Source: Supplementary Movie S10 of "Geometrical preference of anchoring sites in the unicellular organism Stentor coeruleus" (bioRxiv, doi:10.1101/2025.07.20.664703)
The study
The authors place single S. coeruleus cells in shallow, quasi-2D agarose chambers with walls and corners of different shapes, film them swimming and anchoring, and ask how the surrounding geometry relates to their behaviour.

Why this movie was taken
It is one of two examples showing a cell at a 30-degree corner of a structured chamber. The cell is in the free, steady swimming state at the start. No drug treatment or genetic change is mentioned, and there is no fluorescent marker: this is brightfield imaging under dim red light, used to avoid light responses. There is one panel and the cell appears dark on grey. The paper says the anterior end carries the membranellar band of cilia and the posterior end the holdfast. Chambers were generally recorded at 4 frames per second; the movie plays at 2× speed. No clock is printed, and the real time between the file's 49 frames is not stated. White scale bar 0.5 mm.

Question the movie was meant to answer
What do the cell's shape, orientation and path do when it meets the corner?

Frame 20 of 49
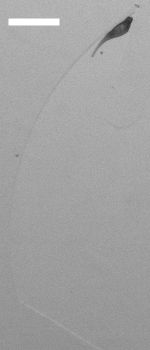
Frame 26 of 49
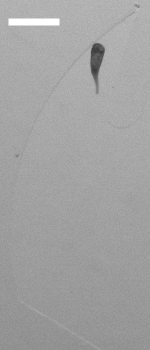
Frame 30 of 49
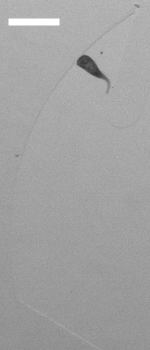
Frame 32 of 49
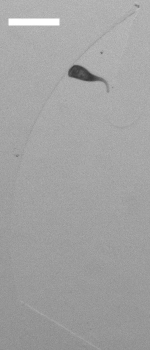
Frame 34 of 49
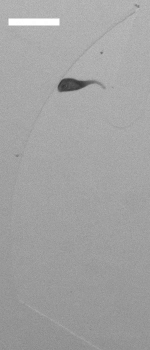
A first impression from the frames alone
One unbroken turn outlasts the swimming weave and may mean that rolling stopped. Seen: from frame 20 to about 39 the body axis rotates roughly 220 degrees in one sense with no visible swing back. The earlier body bend alternated about every six frames, so this turn spans about three weave periods. In close-ups of frames 29-35 a similar ring or curl-like mark stays near the front, and the front keeps a similar oblique outline, unlike its frame-to-frame changes during swimming. Inference: the cell stopped rolling, and the mark may be the oral pouch. Rolling averages out an asymmetric thrust, so stopping it would turn the same asymmetry into a steady turn. The cell would then need no separate steering to escape. Wall torque is the main alternative for frames 26-35, but it explains the free part of the turn (frames 36-39) less well.

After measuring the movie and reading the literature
Stentor nearly stops rolling while turning around
In two movies of the single cell Stentor, the largest turns after hitting a corner or wall (200–300 degrees one way) came while the cell was slow and its usual spin about its long axis was much reduced, but it is not shown that the lost spin causes the turn.

A swimming Stentor rolls about its long axis, so a lopsided thrust alternates sides and the path stays roughly straight. The first reader proposed that in the corner the cell stops rolling, so the same lopsidedness becomes a steady turn.

What speaks against a causal claim comes first. Ciliary beat and surface stripes are unresolved, so cause is untested. In S2 low roll goes with low speed (r = 0.76), roll does not predict yaw at middle speeds (r = 0.11, n = 45), and 29 of 65 slow, low-roll frames hardly turn. Six of 11 one-way runs above 60 degrees in S10 and S2 occurred with normal rolling.

The turn itself is real: 231 degrees one way in frames 21-39, about three six-frame weave periods. The front-edge tilt, a silhouette sign of roll, swaps sides every three to four frames while swimming; from frame 15 to 36 it makes only a small excursion. The ring-like mark drifts slowly across the front. Rolling is slowed rather than stopped, and it slows on entering the wedge, before the turn. The cell backs out first, then turns with its head on the outer wall and its tail close to the inner wall, so S10 alone cannot exclude wall torque. Frames 36-39 are not the wall-free test the reader wanted.

S2 helps partly. All four turns of 200 degrees or more in the two movies were slow, and three of four had a roll signal below the 5th percentile of fast swimming. Two continued well away from side walls, by 132 and 111 degrees; in one, no facet flip occurred from frame 47 to 66. During that event the signal, 2.5-2.8, resembles the non-rolling S3 cell, 2.4, although the wall-clear part including resumption is 5.1. Plateau yaw is within the yaw swing of ordinary swimming at several-fold lower speed, so beat or shape probably changes too.

I infer an avoiding-reaction-like slow phase with persistent sideways torque, at about 0.5, with wall torque contributing. The paper states the non-rolling, circling mechanism for contracted cells; Fig. S11A shows this event and Fig. S4 the trajectories, without roll analysis. Paramecium work already describes rotation shifting from roll to turn and contact reorientation. What remains is a modest new case in two movies, possibly one or two cells.

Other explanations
1. Wall and confinement torque alone. For: S10 contact geometry in 26-35; fastest yaw as the bent tail is released; 2 of 4 slow S2 turns have no wall-clear frames; all 4 rolling turns in S2 gain little while clear (-14 to 39 degrees). Against: 111 and 132 degrees of turn while clear of side walls in two S2 events; floor and ceiling (0.3 mm chamber) not excluded. About 0.35 as the whole cause in S10.
2. Rolling falls simply because all ciliary drive falls with speed. For: r = 0.76 between roll signal and speed. Against: yaw does not fall with it. Not separable here; about 0.4 as the reason for the roll loss.
3. Rolling jammed mechanically in the wedge. For: begins at frame 15 on entry. Against: stays low after backing off. Likely for onset in S10.
4. Slow rolling rather than arrest: accepted as a correction.
5. Ring is the contractile vacuole or another internal body. Not excluded; the silhouette facet is independent of it.
6. Sampling alias: unlikely, both movies resolve 6-7 frames per roll.

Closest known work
Nearest: PMC9946239 (opened), Paramecium avoiding-reaction model citing Jennings; in the turn the rotation axis tilts from the long axis, modelled up to 90 degrees, then forward spiralling resumes. Same: rolling gives way to turning after a stimulus. Differs: Paramecium; model spins faster in the turn, and its spontaneous example keeps spinning. What is left as new: a silhouette measurement of slowed rolling during 200-300 degree contact turns in steady-swimming Stentor.
PMC10206458 (opened): Paramecium at pillars, scattering versus backing plus reorientation. Differs: species; no roll measurement found in the passages read.
PMC9663998 (opened): Stentor coeruleus goes from straight to circling (1.4 mm diameter) on elongating to a trumpet. Differs: slow shape transition, not collision.
PMC4541324 (listing only, not opened): Paramecium turning by self-bending against channel walls.
Jennings 1906 on Stentor avoiding turns: from memory, not reachable; a lead only.

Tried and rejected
Roll signal versus yaw at matched middle speed: no relation (r = 0.11, n = 45). Low roll as sufficient for turning: rejected, 29 of 65 slow low-roll frames barely turn. Texture correlation as roll measure: confounded by focus and speed. Fixed anatomical turning side: inconsistent signs (main slow +0.51, S2 slow -0.28). Frames 36-39 as a wall-free turn: near the wall and rolling. S11: already low roll while fast (rms 2.9), then contracts, and the tracker flips at 21-22; the low roll before collision is a counterexample to roll falling only with contact. S1: mostly slow or anchored, every third frame kept. S2 193-213: drawn boundary overlaps the cell, which may distort tilt.

